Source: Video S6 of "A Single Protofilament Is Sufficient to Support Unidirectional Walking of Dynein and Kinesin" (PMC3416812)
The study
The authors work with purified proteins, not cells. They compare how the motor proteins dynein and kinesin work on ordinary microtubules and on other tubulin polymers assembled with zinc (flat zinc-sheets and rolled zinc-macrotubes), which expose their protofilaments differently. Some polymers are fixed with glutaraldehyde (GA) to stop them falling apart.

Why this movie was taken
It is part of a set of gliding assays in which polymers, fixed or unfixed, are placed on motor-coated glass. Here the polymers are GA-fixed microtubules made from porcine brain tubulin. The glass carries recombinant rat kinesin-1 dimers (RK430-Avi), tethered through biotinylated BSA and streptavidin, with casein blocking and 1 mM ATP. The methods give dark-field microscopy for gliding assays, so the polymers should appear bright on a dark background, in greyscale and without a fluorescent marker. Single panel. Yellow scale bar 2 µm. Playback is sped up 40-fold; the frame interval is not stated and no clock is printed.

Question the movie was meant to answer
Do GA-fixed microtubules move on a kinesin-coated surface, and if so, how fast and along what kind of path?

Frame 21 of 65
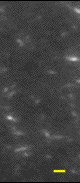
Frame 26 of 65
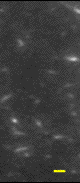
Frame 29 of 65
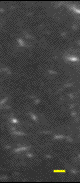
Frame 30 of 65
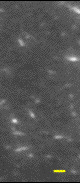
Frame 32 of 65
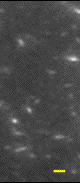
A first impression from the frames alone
A fixed rod slides out of the field, then a similar rod creeps back along the same line and stops near the old site. Seen: the rod holds for about 20 frames, slides lengthwise to the left edge by about frame 30, and leaves a signal at the edge. From about frames 43-46 to 59 a rod at the same angle comes back along the same line at roughly a quarter of the free gliding rate. It stops about 0.4-0.5 µm from the original position. Known: kinesin-1 pushes a given microtubule in one direction only. Inference: if this is one object, it may be a bundle containing antiparallel microtubules with opposing kinesin teams, or a filament that lost active drive and was pulled or diffused back. If it is two objects, they have opposite polarity and use the same line. An antiparallel bundle would fit the reversal following a merger with other polymers, but the edge hides the turning point.

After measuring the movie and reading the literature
Stuck microtubule slides out, then creeps back
In one event in one movie, a stationary fixed microtubule on kinesin-coated glass merges with a second object, slides about 3 µm to the picture edge, pauses there half-visible, and a rod then creeps back along the same line at about a quarter of free gliding speed, stopping about 0.4 µm short of the start.

This is one event in one movie, and its cause is untested. The cropped video cannot show polarity, filament number or what left the picture. My test of filament number by brightness failed its own control: stationary objects changed by 0.52 to 2.09 times in the same frames.

The movement itself is real. A rod about 1.7 µm long rests at the left margin for about 20 frames, slides to the edge, pauses, and a rod comes back along nearly the same line, stopping 0.44 µm from the first position. Neighbours do not move with it, and a parallel line shows nothing similar.

Two details change the first reading. First, the rod does not restart alone: at frames 20-23 another object appears beside it and merges with it. The outgoing rod is longer, 12.8 against 9.5 px. The returning rod is between the two, 11.3, and the final resting rod is 9.1. Movement blur may explain part of this, so the length favours a partner without proving one. Second, the rod does not vanish. Its rear end stays inside the picture during the pause, and the edge was dark before the slide. This favours one object turning around, although a second filament arriving at that moment is not excluded.

A free glider covers about 0.55 µm per frame. The rod goes out at 0.32-0.39 and returns at 0.14-0.15, at constant velocity rather than with the fading speed of elastic recoil. Another object in the field creeps at about 0.12, so slow creeping is not unique to this rod.

My reading, at about 0.4, is that a stalled microtubule was picked up by an oppositely oriented moving one, carried backwards, released, and crept home on its own kinesins. Video S2, on dynein, shows two fixed microtubules sharing a line in opposite directions. That supports this reading and the two-filament rival equally. A lasting bundle is less likely but not excluded.

Counts speak against a general behaviour: 0 of 5 other movies show it, and in this movie the bright glider met or passed close to three stationary objects and carried none. The source paper reports speeds and curvatures of fixed microtubules, not mergers or reversals. The nearest paper opened describes opposing kinesin-1 motors and rescue of stuck microtubules; only the possible pick-up and return is left as new. Uncropped video would decide it.

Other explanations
1. Two different filaments: the rod leaves and an opposite one enters. Likelihood about 0.3. For: kinesin-1 drives a filament one way (established knowledge); opposite filaments share a line in S2; the stop is 0.44 µm off the old site. Against: no edge patch before the slide, smooth slowing into a visible pause with no gap, matching resting length. Not excluded.

2. Lasting antiparallel bundle with tug-of-war reversal (first reader's main idea). Likelihood about 0.15. For: pause and slow return; the returning rod is still wider and longer than the resting one. Against: at final rest it has single-rod length and no excess light. Filament number was not measured.

3. Elastic tether or diffusive return. Likelihood about 0.1. For: stops near the old site. Against: constant velocity fits better than recoil, with steady motion over about 15 frames.

4. Flow, drift or local disturbance. Likelihood about 0.05. For: the bright polymer about 5 µm below changed shape at frames 22-24. Against: it shifted right while the rod went left, and other neighbours stayed.

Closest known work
Nearest opened: PMC6904222 (keyword passages). Same: kinesin-1 teams include driving and resisting motors, and a stuck microtubule resumes gliding when more motors engage. Differs: no second filament and no reversal in the passages read. Left as new: only the possible pick-up and return, seen once.

PMC5175155 (keyword passages): microtubules split lengthwise into mobile protofilament bundles on kinesin. Same: one object becomes two. Differs: no return along the line in the passages read.

PMC6079095 (search opening only): DNA-linked swarms on kinesin; engineered crosslinkers.

PMC11129142 (search opening only): nematic bands and flocks from filament collisions; dense collective motion.

Lead from memory, not opened or tested: antiparallel microtubules with opposing kinesin-1 teams moving both ways (Leduc et al., 2010).

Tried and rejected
Stage drift: rejected with neighbours and a parallel line. Elastic recoil: fits worse. Counting filaments by brightness: abandoned, because stationary controls changed by 0.52 to 2.09 times in the same frames and raw box sums were noisy. First creeper speed of 0.14 µm/frame: corrected to 0.12, as the first track ended on the scale bar. S1 candidates: passing or crossing filaments. S2 reversal: most simply a tracker swap. S5: not followable.

